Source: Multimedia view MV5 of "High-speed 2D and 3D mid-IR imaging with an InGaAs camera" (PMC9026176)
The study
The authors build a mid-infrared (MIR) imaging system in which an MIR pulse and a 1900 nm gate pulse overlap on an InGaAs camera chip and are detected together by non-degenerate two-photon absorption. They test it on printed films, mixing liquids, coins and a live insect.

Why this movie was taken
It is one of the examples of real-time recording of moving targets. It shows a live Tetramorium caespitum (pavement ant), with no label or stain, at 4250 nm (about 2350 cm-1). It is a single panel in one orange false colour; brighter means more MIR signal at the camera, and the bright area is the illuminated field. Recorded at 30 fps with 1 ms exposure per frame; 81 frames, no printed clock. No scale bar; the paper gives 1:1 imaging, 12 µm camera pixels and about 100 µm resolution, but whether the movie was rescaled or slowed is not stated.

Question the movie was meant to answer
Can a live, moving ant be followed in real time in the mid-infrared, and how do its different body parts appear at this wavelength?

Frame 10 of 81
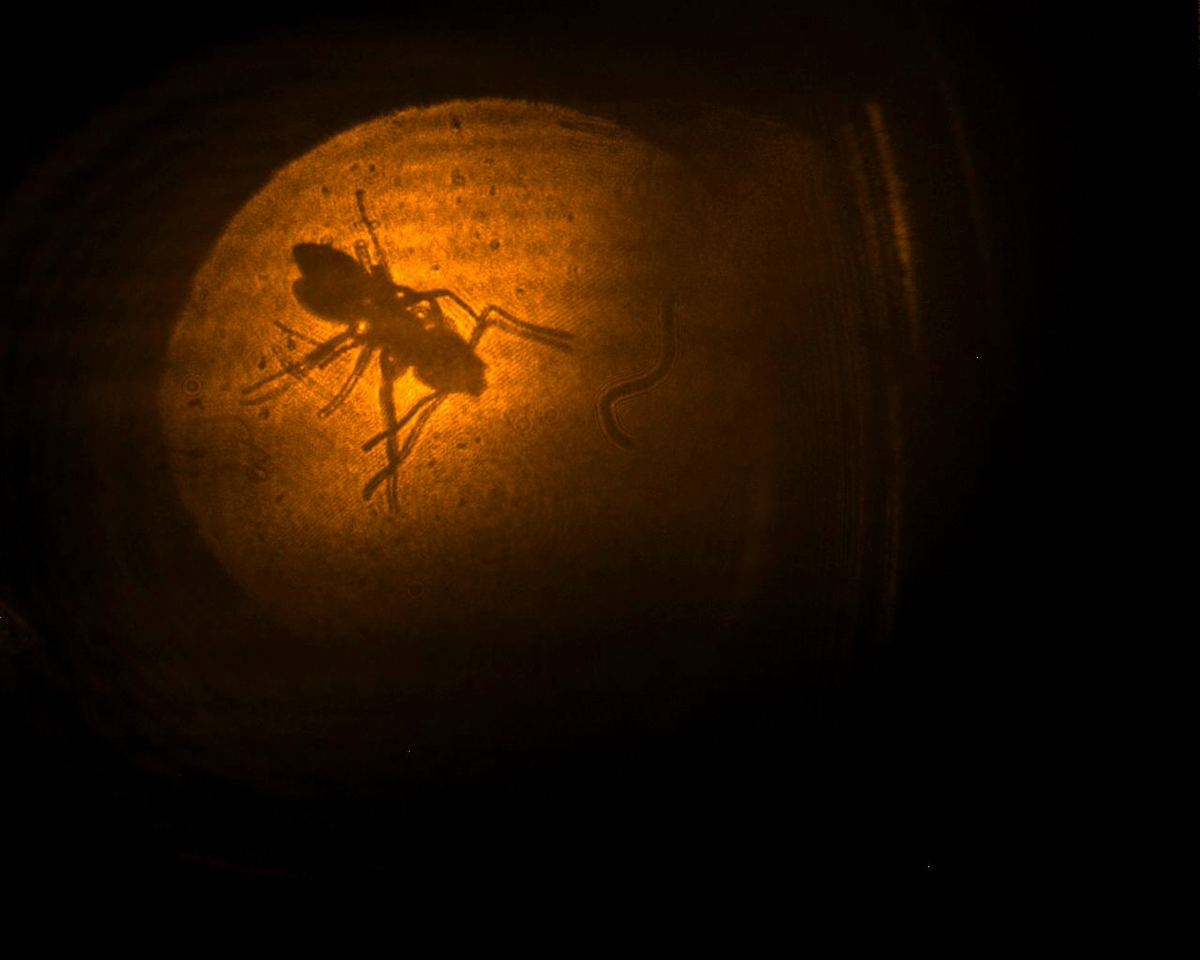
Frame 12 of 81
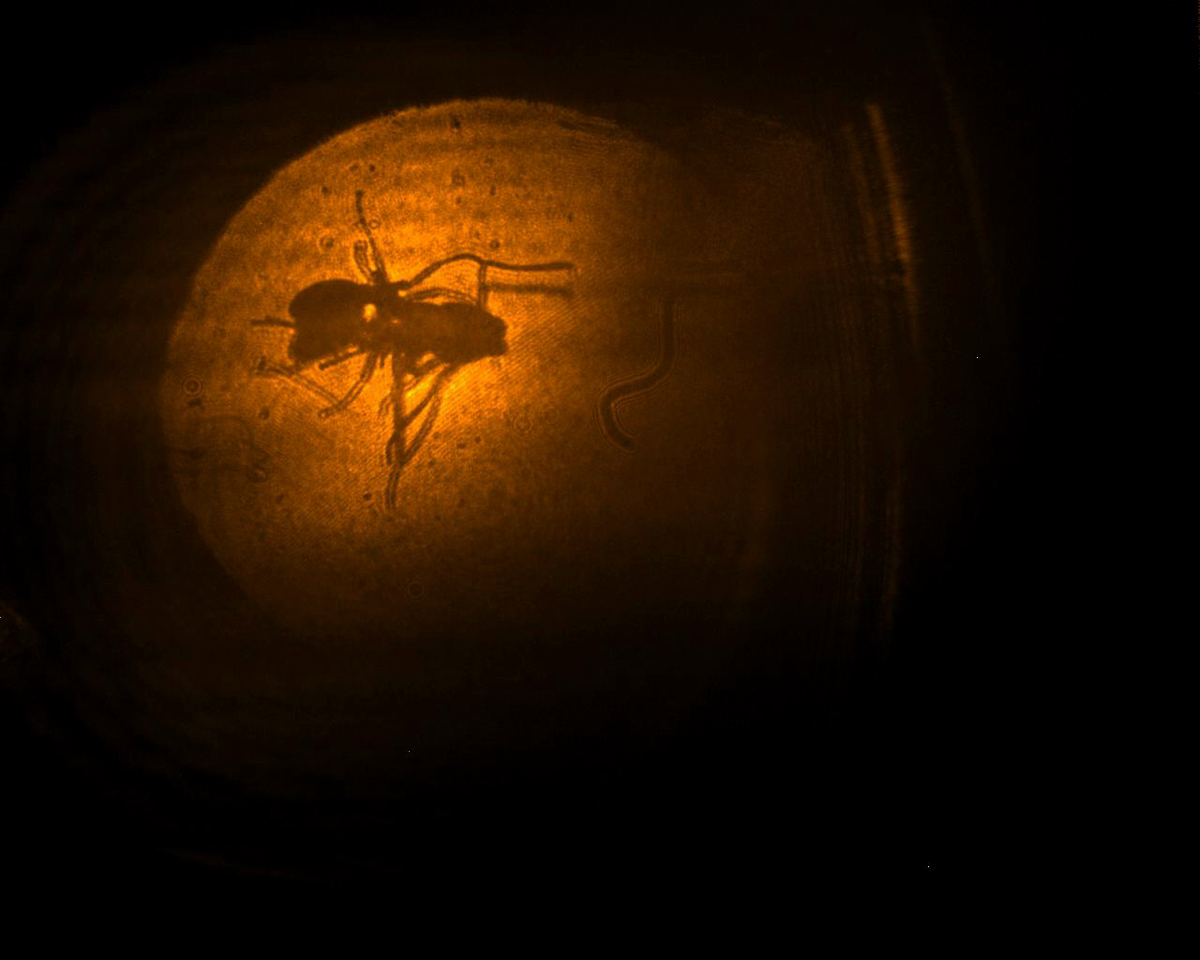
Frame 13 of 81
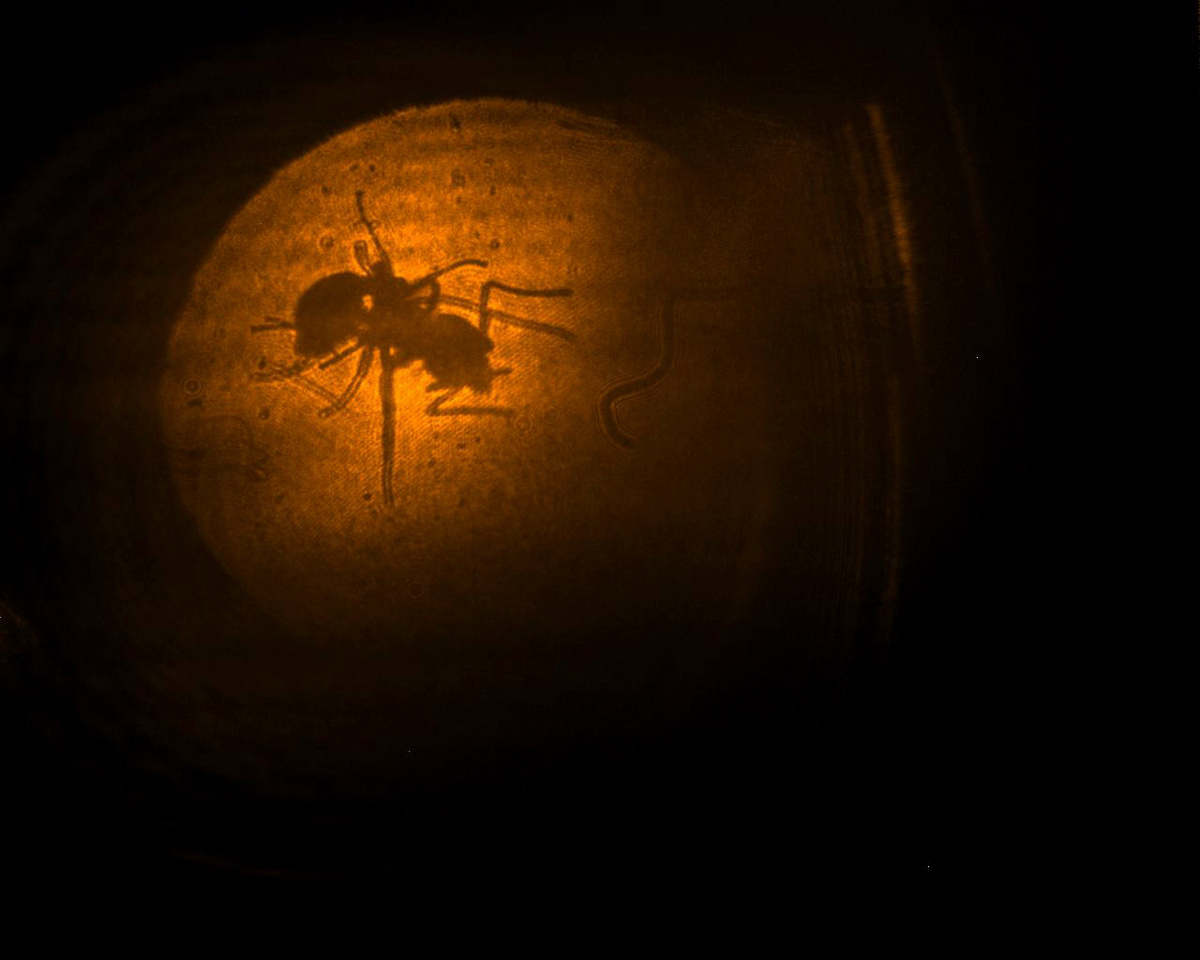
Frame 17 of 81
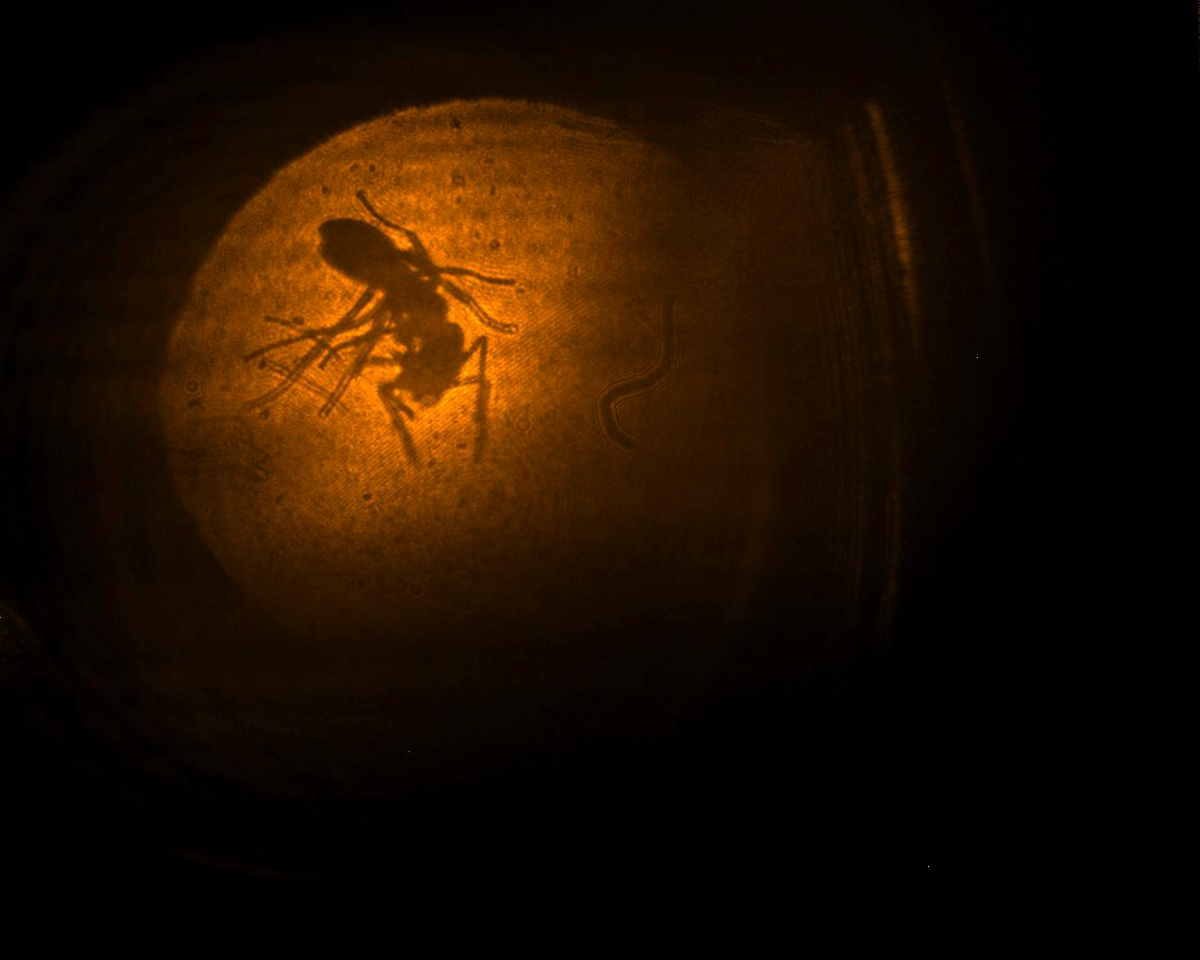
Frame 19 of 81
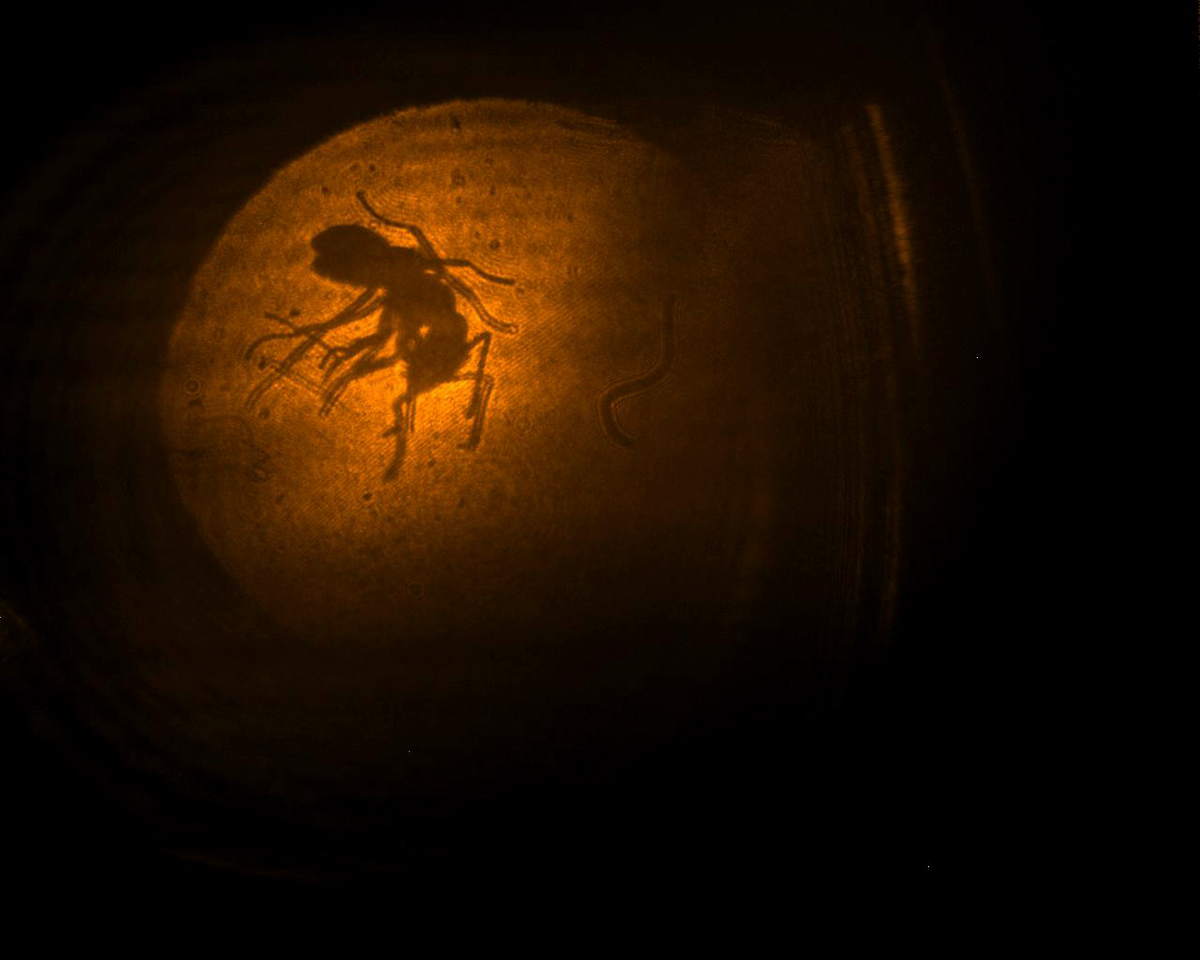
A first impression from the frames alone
Image doubling is narrow at the body and widest at planted feet, so the body may lie nearer the reflecting plane than the feet do. Seen: second images share one displacement direction. Legs are nearly single at their bases and clearly paired toward the feet (frames 36-48, 67-78), while the gaster's two images range from well parted (44) to almost merged (55, 81). Inference: for an ant standing directly on a reflective or shadow-receiving surface, doubling should vanish where the feet touch and grow with height, which is the opposite. A constant camera ghost would give equal spacing everywhere. The ant may therefore cling to a window with its back toward a reflector, perhaps inverted or in a shallow gap, and a merged gaster may be close to touching the reflector. An ant on its back would also give wide doubling at the feet, but feet that stay fixed while the trunk turns argue against it. The geometry affects how posture, grip and 'lifting' are read, and the background does not describe it.

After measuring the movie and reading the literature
Double silhouettes suggest ant's feet are farthest from mirror
Each part of one filmed ant appears twice, and the gap between copies is wider at a planted foot than at the rear body or most of the antennae, which suggests the ant clings to a window with its body towards a mirror-like surface.

The geometry behind this finding cannot be tested from the files: there is no holder drawing, beam angle or calibration wire. What can be seen is that one ant, in one recording, casts two silhouettes whose separation differs between body parts.

The doubling always runs vertically in the image while the ant turns, so it belongs to the optics and not the animal. A planted foot is doubled by a median of 47 px in 33 of 33 measurable frames. The antennae are doubled by 13-44 px, with smooth change along a single antenna in three frames, for example 30 to 43 px toward the tip in frame 13. The gaster is doubled by 30-33 px in 8 of 11 frames and about 20 px in the other three. Compared within the same frames, the gaster's gap is smaller than this foot's in 5 of 5, and the antenna's in 3 of 3. A fixed camera ghost cannot do this.

In 11 of 11 frames a lone gaster lobe is about as dark as the overlap; two superimposed pictures would leave each lone lobe half bright. The light therefore most likely passed the ant twice, as when an oblique beam is reflected from a plane behind it. Spacing then measures distance from the reflector and the foot is farther away than the body: the reverse of an ant standing on a mirror. Clinging to a window facing the reflector fits best, but is inference.

Several measurements weaken the ranking. A second foot (37-44 px) and an upright leg (about 35-45 px) are imprecise, and template matching puts the gaster at 38-40 px, so these overlap. Antennal tips reach 43-44 px. Paired specks at 49-57 px hint at a dusty window, but ant residue makes comparable clusters.

The claim that legs open from single at the base to paired at the foot fails: in the upright leg the pair is two rims 6-8 px apart sideways, the edges of one translucent leg, and the darker part above is where the copies overlap. Contact with the reflector and 'inverted' posture are not supported.

Four other movies show no vertical copy, while an injected one is found in all four; their holders may differ, so they are not true controls. The paper's text and ant figure do not mention the second image; its supplement was unavailable. Using reflections for insect depth is established in a mirrored blowfly arena. This is an unplanned case of that principle, mainly a fact about the set-up, useful for reading posture and the leg-transparency statement.

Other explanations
1. Rigid camera or window ghost: against, gaps of 13-51 px, lone lobes fully dark in 11 of 11 frames, fibre single. 2%.
2. Frame blending or motion blur: against, foot A stays doubled while still over 33 frames; direction fixed while the ant turns. 1%.
3. Two crossing beams with no reflector, spacing set by distance from focus: predicts half-dark single copies; a check contradicts. 4%.
4. Upright ant on a mirror or on a plate above one: foot gap should be smallest; foot A's is larger than gaster in 5 of 5 frames. About 8%, since other feet are poorly measured.
5. Ant on its back on the reflector: also gives wide feet, but foot A stays put while trunk and antennae move. About 8%.
6. Constant shift seen at changing body headings: explains part of the gaster merging, but not the antennal gradients; frame 55 fits reject 33 px and above. 5%.
7. Rims of translucent legs: correct for the narrow leg pairing, not for the 13-50 px doubling.

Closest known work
Nearest: PMC2773008 (opened by keyword), blowflies filmed in a corner-cube mirror arena so that one camera gives 3D position from reflections. Same: reflection gives insect depth with one camera. Differs: deliberate, calibrated, free flight. PMC9026176 (opened): same movie; moving ant and translucent legs, not the doubling. PMC7371741 (opened by keyword): same group's silicon-camera method, bee wing and nematodes; no doubling in the passages read. PMC10256700 (abstract only): MIR 3D by time of flight. Left as new: an unplanned second silhouette of this one ant in the mid-infrared, its part-by-part gap, and its effect on apparent leg transparency. Searches in checks found no direct match.

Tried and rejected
Per-frame strongest autocorrelation peak: too noisy, peaks scattered from 20 to 65 px; used only pooled. Template matching on antennae slid along the ridge, hit the search limits and sometimes gave 8 px; replaced by column minima. On the gaster it returned the 8 px limit as best in several frames. First ellipse fit hit parameter bounds; repeated with wider bounds; synthetic 36 px recovered as 36-39 and 22 px as 25-30, so small gaps are overestimated. Speck stacking gave 51 px only as third-strongest peak (z -3.2); an earlier stack was contaminated. Foot B and leg C were too imprecise to support the ranking alone; leg D (frames 12-14) showed no clear step in 13 and 14.

